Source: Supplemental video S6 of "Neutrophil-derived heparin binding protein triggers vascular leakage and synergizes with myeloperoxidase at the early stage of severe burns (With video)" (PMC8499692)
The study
The authors ask how proteins released by neutrophils, including heparin binding protein (HBP) and myeloperoxidase (MPO), affect blood vessels early after severe burns. They use patient samples, cultured human endothelial cells, and live confocal imaging of vessels in anaesthetised C57BL/6 mice.

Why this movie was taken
It is the recombinant MPO (rMPO) alone condition, to be compared with rHBP alone and rHBP plus rMPO. rMPO was injected into the tail vein (1 µg/g in the matching figure). The vessels are in abdominal skin, freed on one side of a midline cut, gently pulled back and viewed on a Zeiss LSM 900. Red is Texas Red dextran (70,000 MW), a plasma tracer injected by tail vein; neutrophils are not described as labelled here. Single panel; elapsed minutes are printed at the left in the last frame (20 min), and the shot represents 20 min. The exact moment of rMPO injection relative to the first frame is not stated. Scale bar 50 µm.

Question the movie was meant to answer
Does rMPO alone change the distribution of the plasma tracer in and around the vessels, and if so, when and where?

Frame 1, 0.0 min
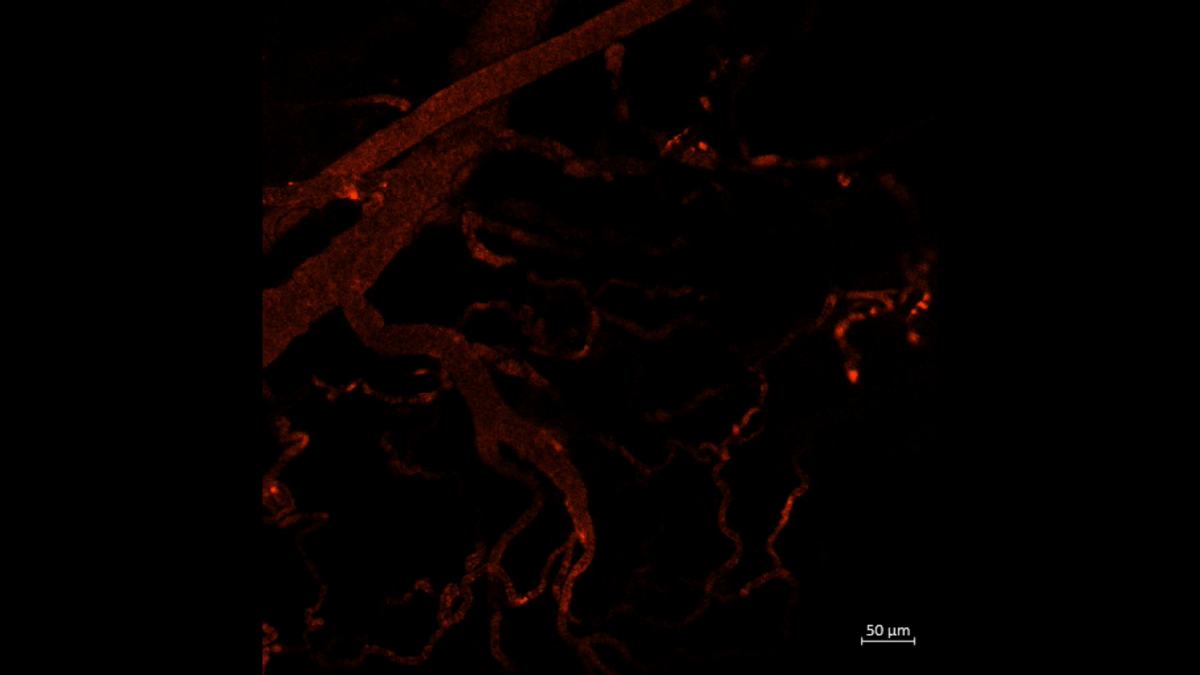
This is a living skin microcirculation in which the endothelium holds plasma inside the vessels while letting water and small solutes exchange. A straight, even-calibre vessel, probably an arteriole, crosses a wider one, probably a venule. The wider vessel joins a branching trunk, likely a collecting venule, that connects with tortuous capillaries. The 70,000 MW dextran is about the size of albumin, so a healthy continuous endothelium, with its glycocalyx and VE-cadherin junctions, largely retains it. In inflammation elsewhere, postcapillary venules are usually where junctions open first.

The experiment asks whether MPO can loosen that barrier by itself. MPO is a cationic neutrophil enzyme that binds heparan sulfate on endothelium and makes hypochlorous acid, but only if hydrogen peroxide is available, so the protein alone may do little.

At this moment the barrier appears largely intact: dextran fills the lumens, vessel edges are sharp, and the tissue between vessels, including around the venular trunk, is nearly dark. Brighter beads and short segments in some capillaries probably reflect uneven plasma and red-cell packing or slow flow; a few bright spots beside the large vessels could be small branches or tracer held at the wall. Because the injection time is unstated, this is a starting reference, not a certain pre-MPO baseline.

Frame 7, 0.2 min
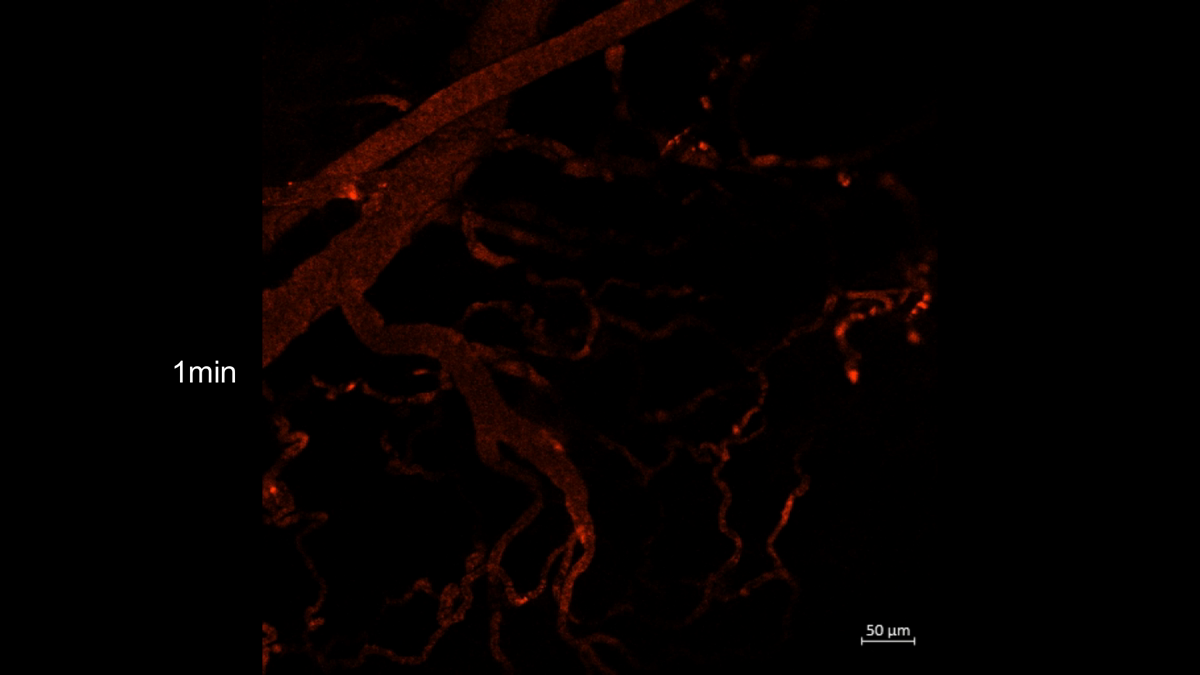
The endothelium is still holding plasma in at the printed 1 min mark. Dextran stays within sharp vessel edges, and the tissue beside the venule, its branching trunk and the capillaries remains as dark as before, so no leak is detectable yet. If MPO is already circulating, binding to the glycocalyx has not opened gaps large enough for visible 70 kDa tracer escape. A slow, small leak could still be below detection this early.

The probable arteriole also keeps its calibre. In other work MPO can consume endothelial nitric oxide, which would favour constriction, but smooth muscle tone shows no visible change here.

The brightest capillary beads and the spot where the two large vessels meet stay in place. This favours stalled plasma, tracer held at the wall or vessel segments turning through the focal plane over packets carried by brisk flow. Because they were present at the start and are not spreading, they are not evidence of new leakage.

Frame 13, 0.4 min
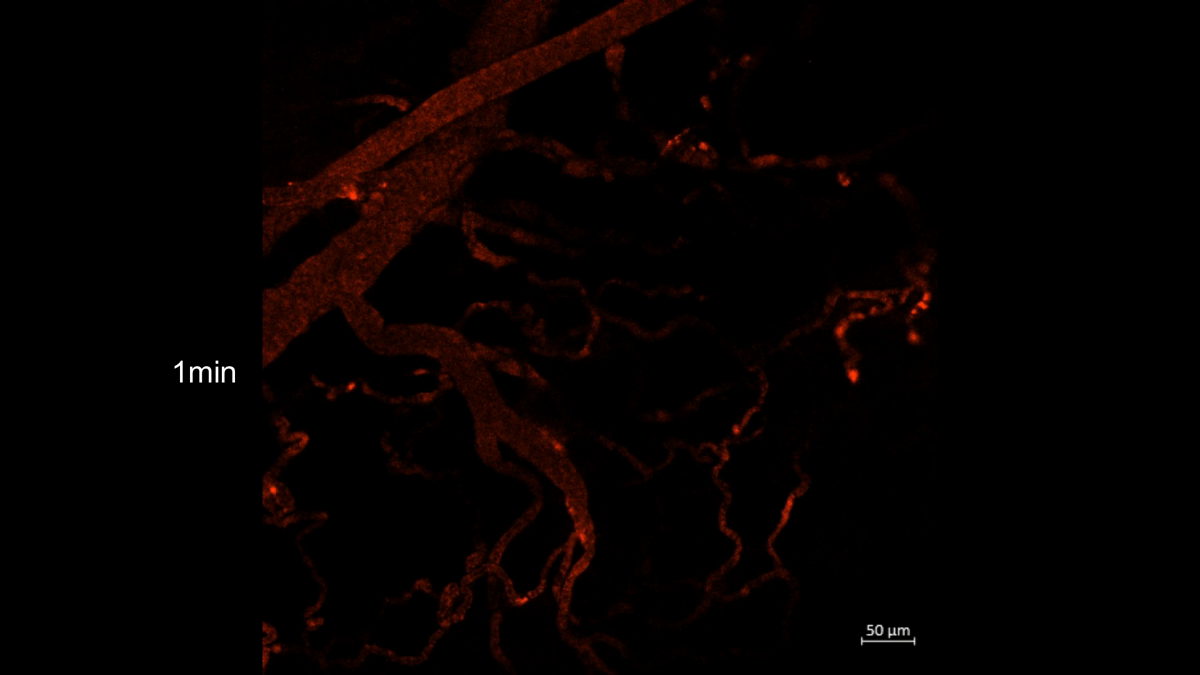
The endothelium shows no visible change and still retains the 70 kDa dextran. Tissue beside the venule, around its branch point and between the capillaries stays dark, with no halo building outside the walls, and the bright spot at the crossing of the two large vessels has not spread. Both large vessels also keep their calibre.

The printed clock still reads 1 min, so this adds little time for a barrier response. It argues only against an abrupt opening of venular junctions, as histamine can cause within minutes in other work. It cannot exclude slower effects of MPO, such as glycocalyx loss, which might precede any leak and would not necessarily show with this plasma tracer. The venule's fine mottling shifts between frames, probably from passing red cells that exclude dextran plus detector noise, so it is not evidence of a wall change.

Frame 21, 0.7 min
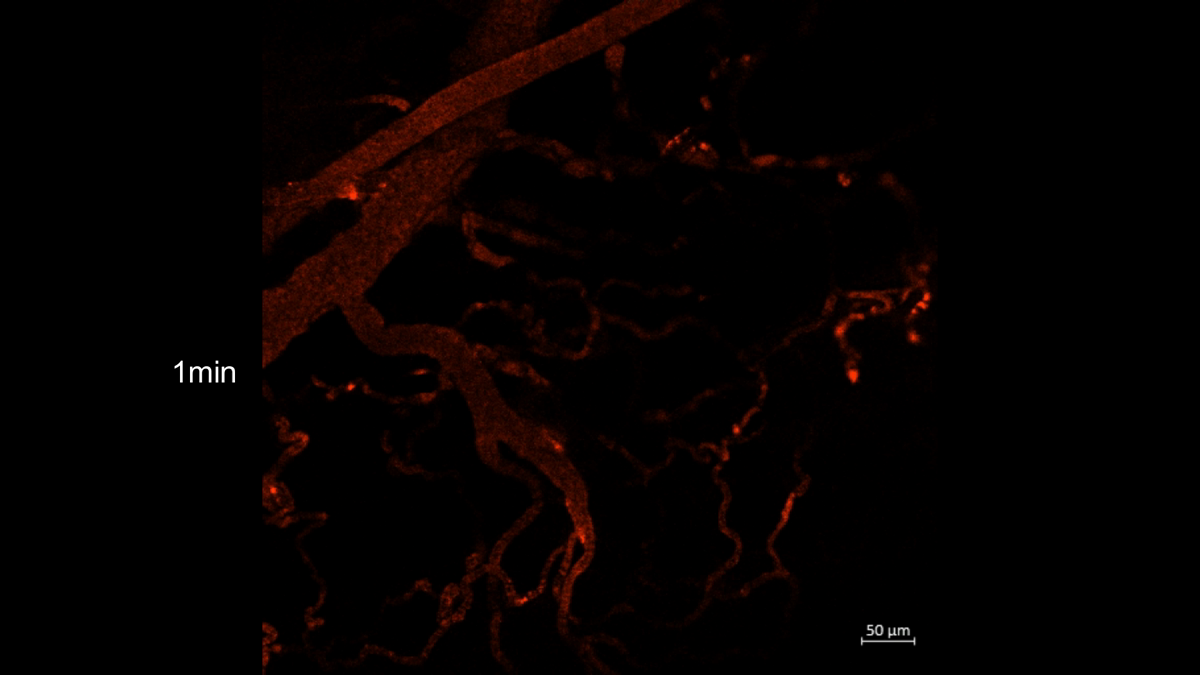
The endothelium still shows no visible response and continues to hold the 70 kDa dextran in the plasma. The tissue in the angle between the venule and its branching trunk, where an early venular leak might first collect, stays dark up to the vessel edge. Tracer inside the large vessels is about as bright as before, so there is no sign of plasma tracer being lost.

A few thin capillaries between the trunk and the far capillary bed look slightly fainter or more broken. Their paths are unchanged and no tracer appears around them, so a slight focus shift or passing red cells is more likely than capillary closure or leak.

The printed clock still reads 1 min, so this extends the early reference more than it tests MPO. Any binding of MPO to the glycocalyx, or oxidant production by it, would be invisible here unless it changed tracer retention, vessel calibre or flow.

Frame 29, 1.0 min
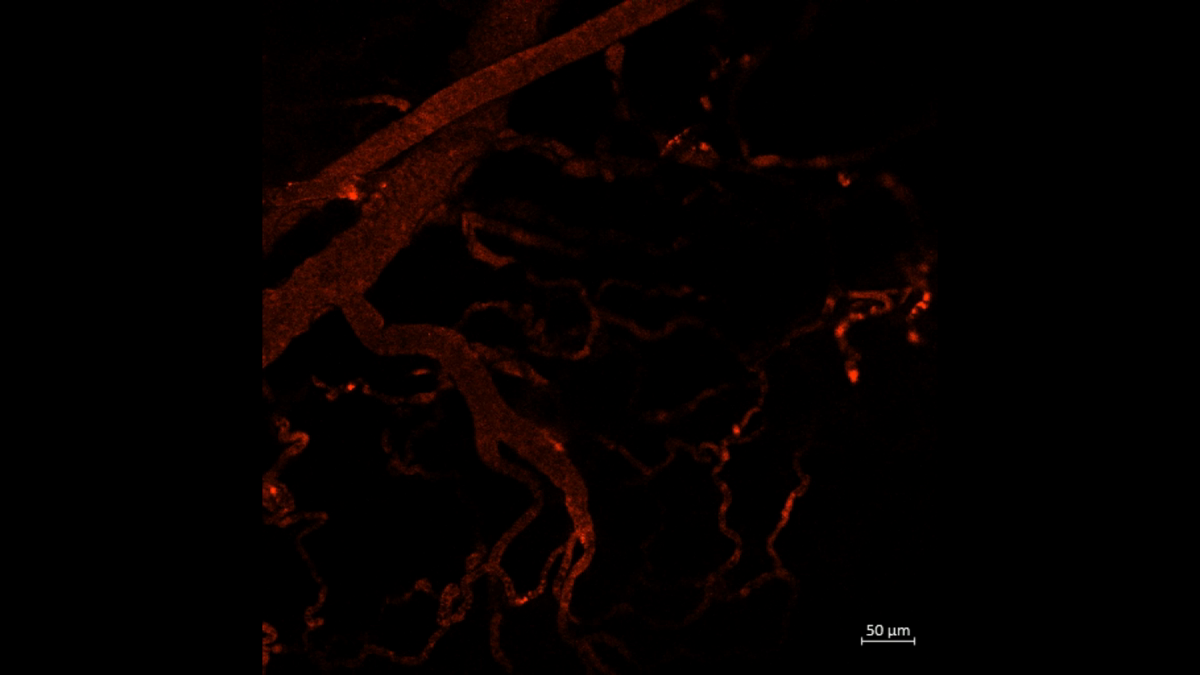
The endothelium still keeps the 70 kDa dextran inside the vessels. Tissue beside the venule and in the angle with its branching trunk remains dark, the walls stay sharp and both large vessels hold their calibre, so MPO has not produced a detectable leak.

At the venule's crossing, small rounded outlines roughly the size of a white cell are clear again beside the persistent bright spot. They could be unlabelled leukocytes held on the endothelium and excluding dextran; in other work MPO's positive charge draws neutrophils to the vessel wall. However, the same outlines were there in the first half minute and only faded briefly at 0.7 min, and the thin dark curves along the opposite edge have been present throughout. That favours fixed structure, such as wall folds or a joining branch passing in and out of focus, over newly arriving cells. Cells that roll, stick or accumulate later would support leukocyte recruitment.

The bright spot has not spread, which again argues against leakage there. The printed time is now absent, so this frame's biological time is uncertain.

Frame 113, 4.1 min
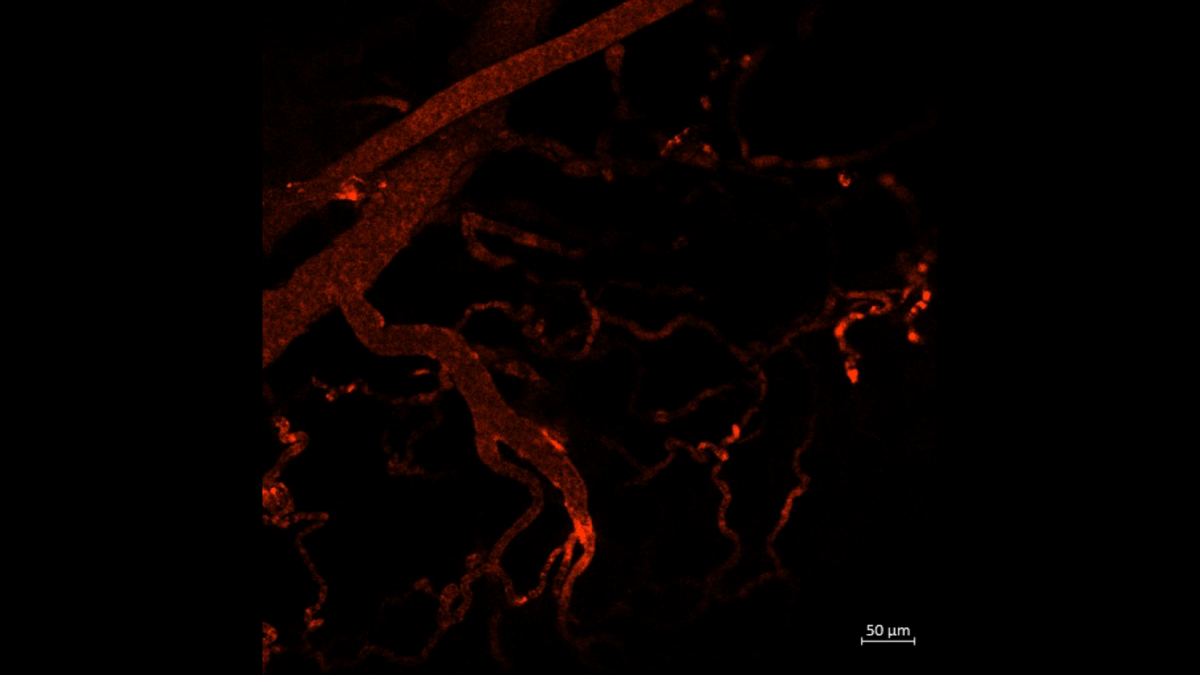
At about 4 min on the printed clock the endothelium still retains the 70 kDa dextran, but the blood inside these vessels is barely moving. Clumps of red cells and plasma gaps can be followed from one image to the next, creeping along the venule at roughly 25 µm/min and along the probable arteriole at several tens of µm/min. From about 3 min the trunk's own column can also be followed, drifting toward the venule at 10 to 20 µm/min. In mouse ear skin, arterioles carry red cells faster than 100 µm per second (PMC6048163), so flow here is close to arrest. Stretch of the freed skin, anaesthesia or constriction upstream could cause this; MPO consuming nitric oxide is one possibility, but the large vessels keep their calibre.

Tissue beside the venule and between most capillaries stays dark, so no leak has been detected. Such slow flow may also mean low pressure, which would weaken the force driving plasma out.

Tracer brightens where small tributaries join the far end of the trunk and along a short streak on its margin, without an outside halo. Plasma-rich streams or dextran held at the wall could explain it, with some focus shift. The rounded outlines beside the venule's crossing have not accumulated, so leukocytes gathering there lose support.

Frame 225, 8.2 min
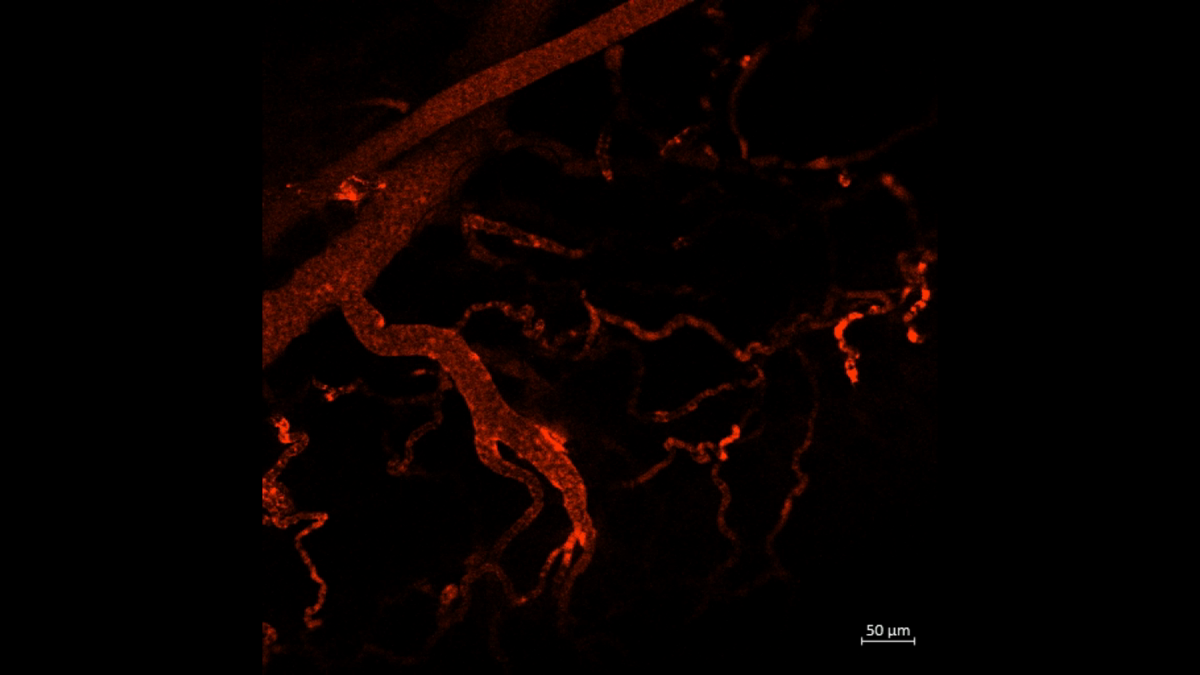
At about 8 min, just after the last printed clock, the trunk's blood column has slowed further while the endothelium still keeps most of the 70 kDa dextran inside. The column creeps toward the venule at only about 6 to 12 µm/min, so red cells and plasma gaps now stand out as coarse granules that move together. The granular look is therefore mainly nearly stagnant blood rather than dextran taken up by the wall. The probable arteriole remains smoother and still creeps faster, at roughly 30 to 40 µm/min.

The short streak at the trunk's margin has widened into a persistent patch, with at most a faint haze beside it. The patch stays in place while the column slides past, so it belongs to the wall or lies just outside it. Dextran may be held at the endothelium, taken up by a perivascular macrophage, or collecting from a small leak. This makes passing plasma-rich streams unlikely there.

Tissue in the angle of the trunk and between capillaries stays dark and the large vessels keep their calibre, so there is no broad venular leak after MPO. The trunk has brightened more than the large vessels and some deeper capillaries have faded, so a small focus change also contributes.

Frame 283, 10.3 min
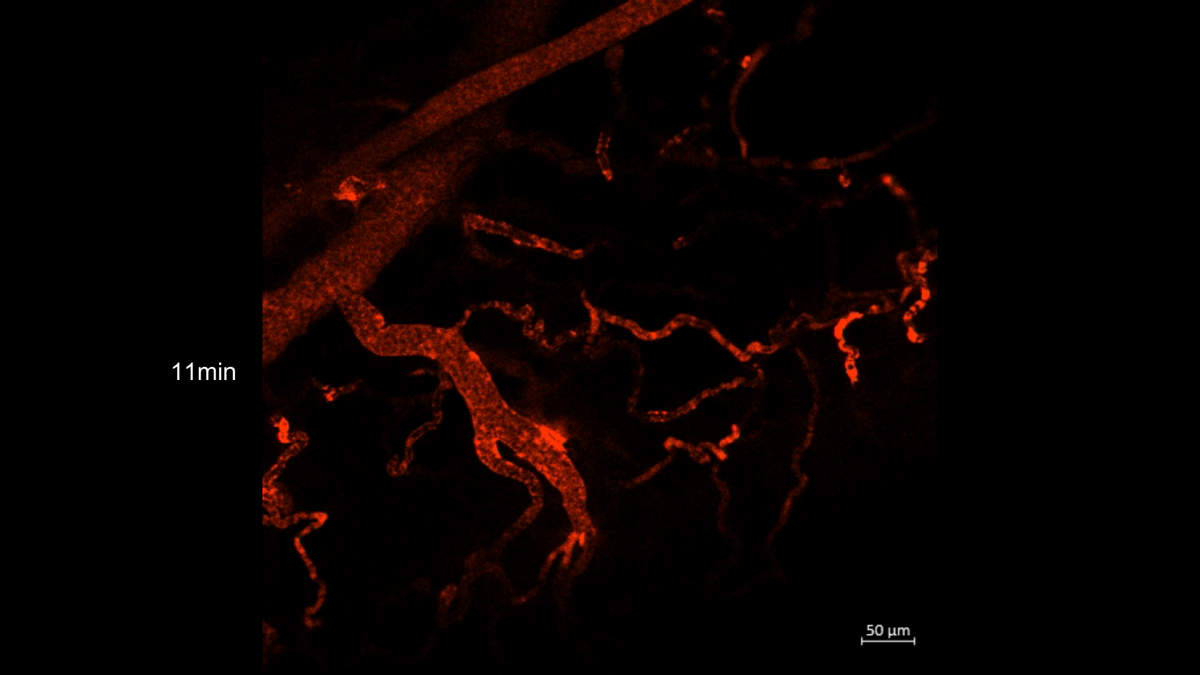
At about 11 min on the printed clock the blood in the venular trunk has reversed. Its column stopped near 9 min and now creeps back from the venule toward the capillaries at about 5 µm/min. The trunk's side branch turned at the same moment, while blood in the main venule kept its direction at about 25 µm/min. Pressure at the two ends of the trunk must be nearly equal, so a small change can tip the column either way; the movie does not show whether this began upstream or in the venule.

The endothelium still retains most of the 70 kDa dextran, and most tissue between capillaries stays dark, so MPO has caused no widespread barrier opening. The main candidate leak site is the marginal patch, which has nearly doubled in bright area since 8 min and stays fixed as the blood column slides past. The haze on its tissue side has also about doubled but is still faint and close to the wall. That fits a very small leak, tracer held by the wall or a perivascular cell, or glow from the patch itself.

Deeper capillaries and the trunk's root dim while other capillaries sharpen, suggesting a shift in focal depth rather than lost perfusion.

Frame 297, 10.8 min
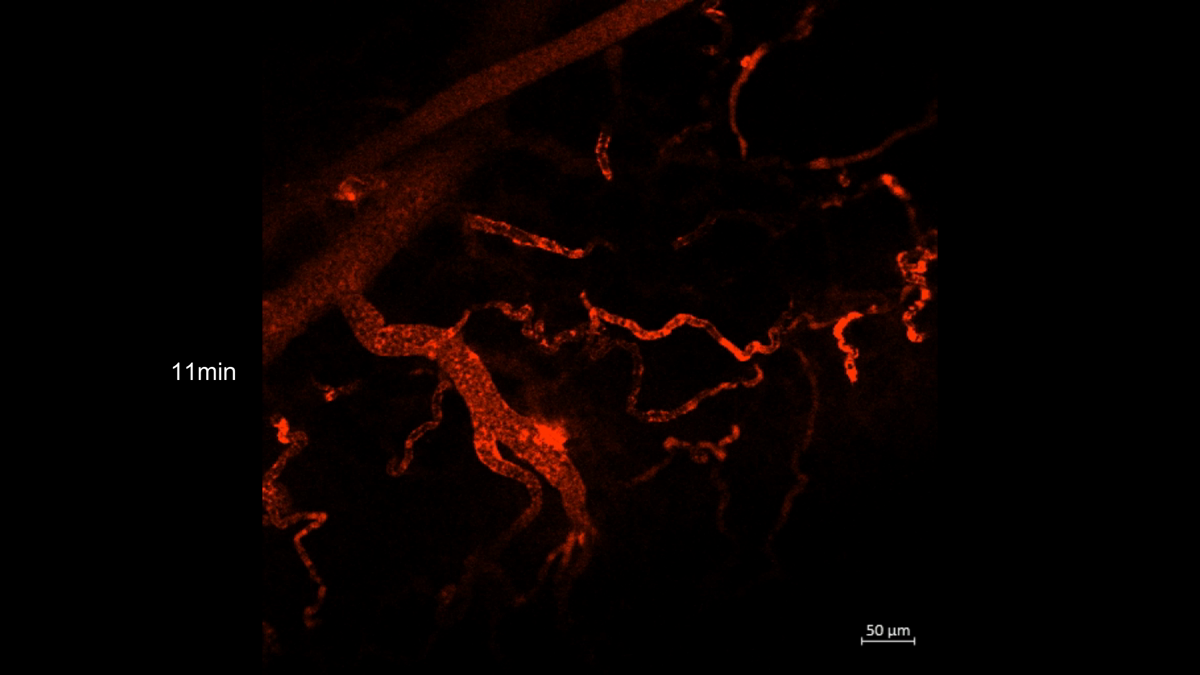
The venular trunk now shows a clearer candidate leak, but much of the sudden gain comes from a change of focal depth. The marginal patch and the haze beside it brighten in two abrupt jumps, near 10.4 and 10.8 min, and in those same images the venule and probable arteriole dim. A junctional leak would not step up within one image while vessels elsewhere lose signal, so the jumps mark refocusing toward the trunk's margin and the shallower capillaries. The large vessels' dimming is therefore not tracer loss.

The new depth still reveals something real: a haze extending from the patch into the tissue toward the neighbouring capillary loop, which had already been growing slowly before the jumps. This makes a small local escape of plasma more likely, probably through a few loosened junctions, with some dextran trapped at the wall or taken up by a perivascular cell.

A very faint glow also appears around the far capillary tuft. It could be a second seep or out-of-focus capillaries. The trunk keeps its calibre and its blood still creeps backward, so any barrier change after MPO remains patchy rather than a general venular opening.

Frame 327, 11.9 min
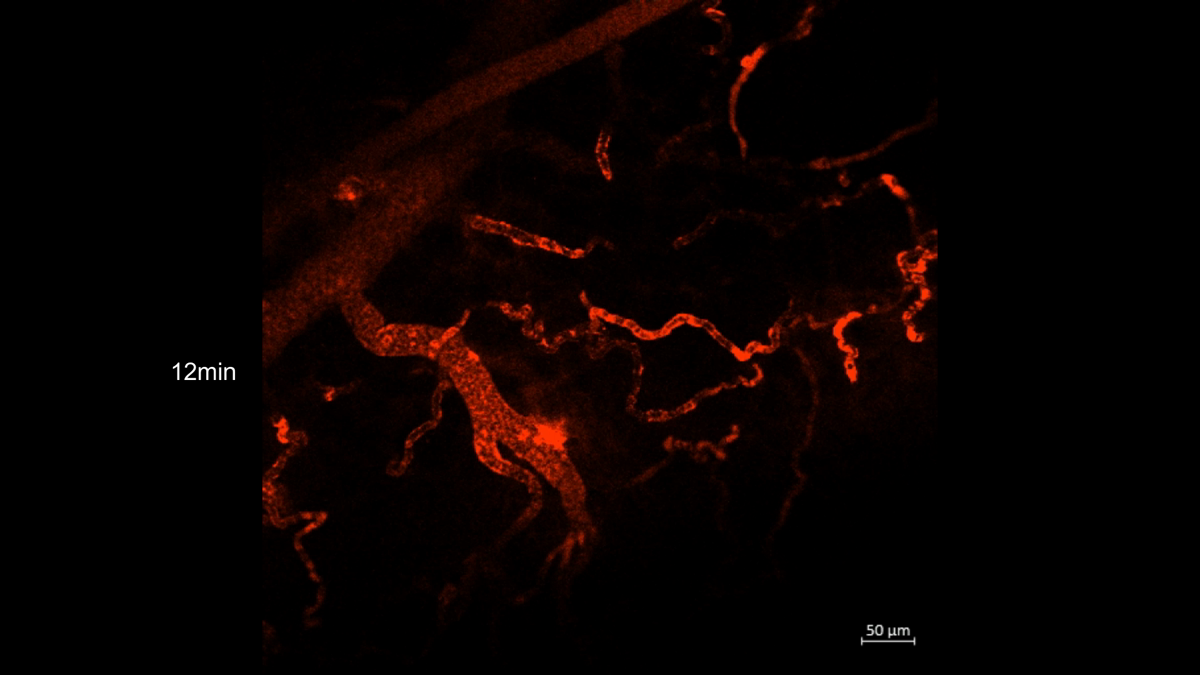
The venular trunk appears to be letting a little more plasma into the tissue. Around the printed 12 min mark, the dextran haze beside the marginal patch is slightly brighter and can be followed for several tens of micrometres toward the capillary loop, fading with distance. The bright patch itself barely enlarges. A compact core with a thin, graded haze fits slow escape through a few loosened junctions, with tracer probably held near the exit by matrix or a perivascular cell while the rest diffuses away.

This gain is gradual, unlike the earlier jumps, and it continues while the large vessels and the trunk's deeper tributaries dim. A general brightness rise therefore cannot explain it, although focal drift could still contribute. Its reach makes glow from the patch or purely wall-held tracer less likely.

The tissue around the far capillary tuft is brightening slowly too, so leakage may not be confined to one place, though that glow is still very faint. The rest of the trunk keeps its edge and calibre. Without a vehicle control, MPO cannot be separated from local surgical injury as the cause.

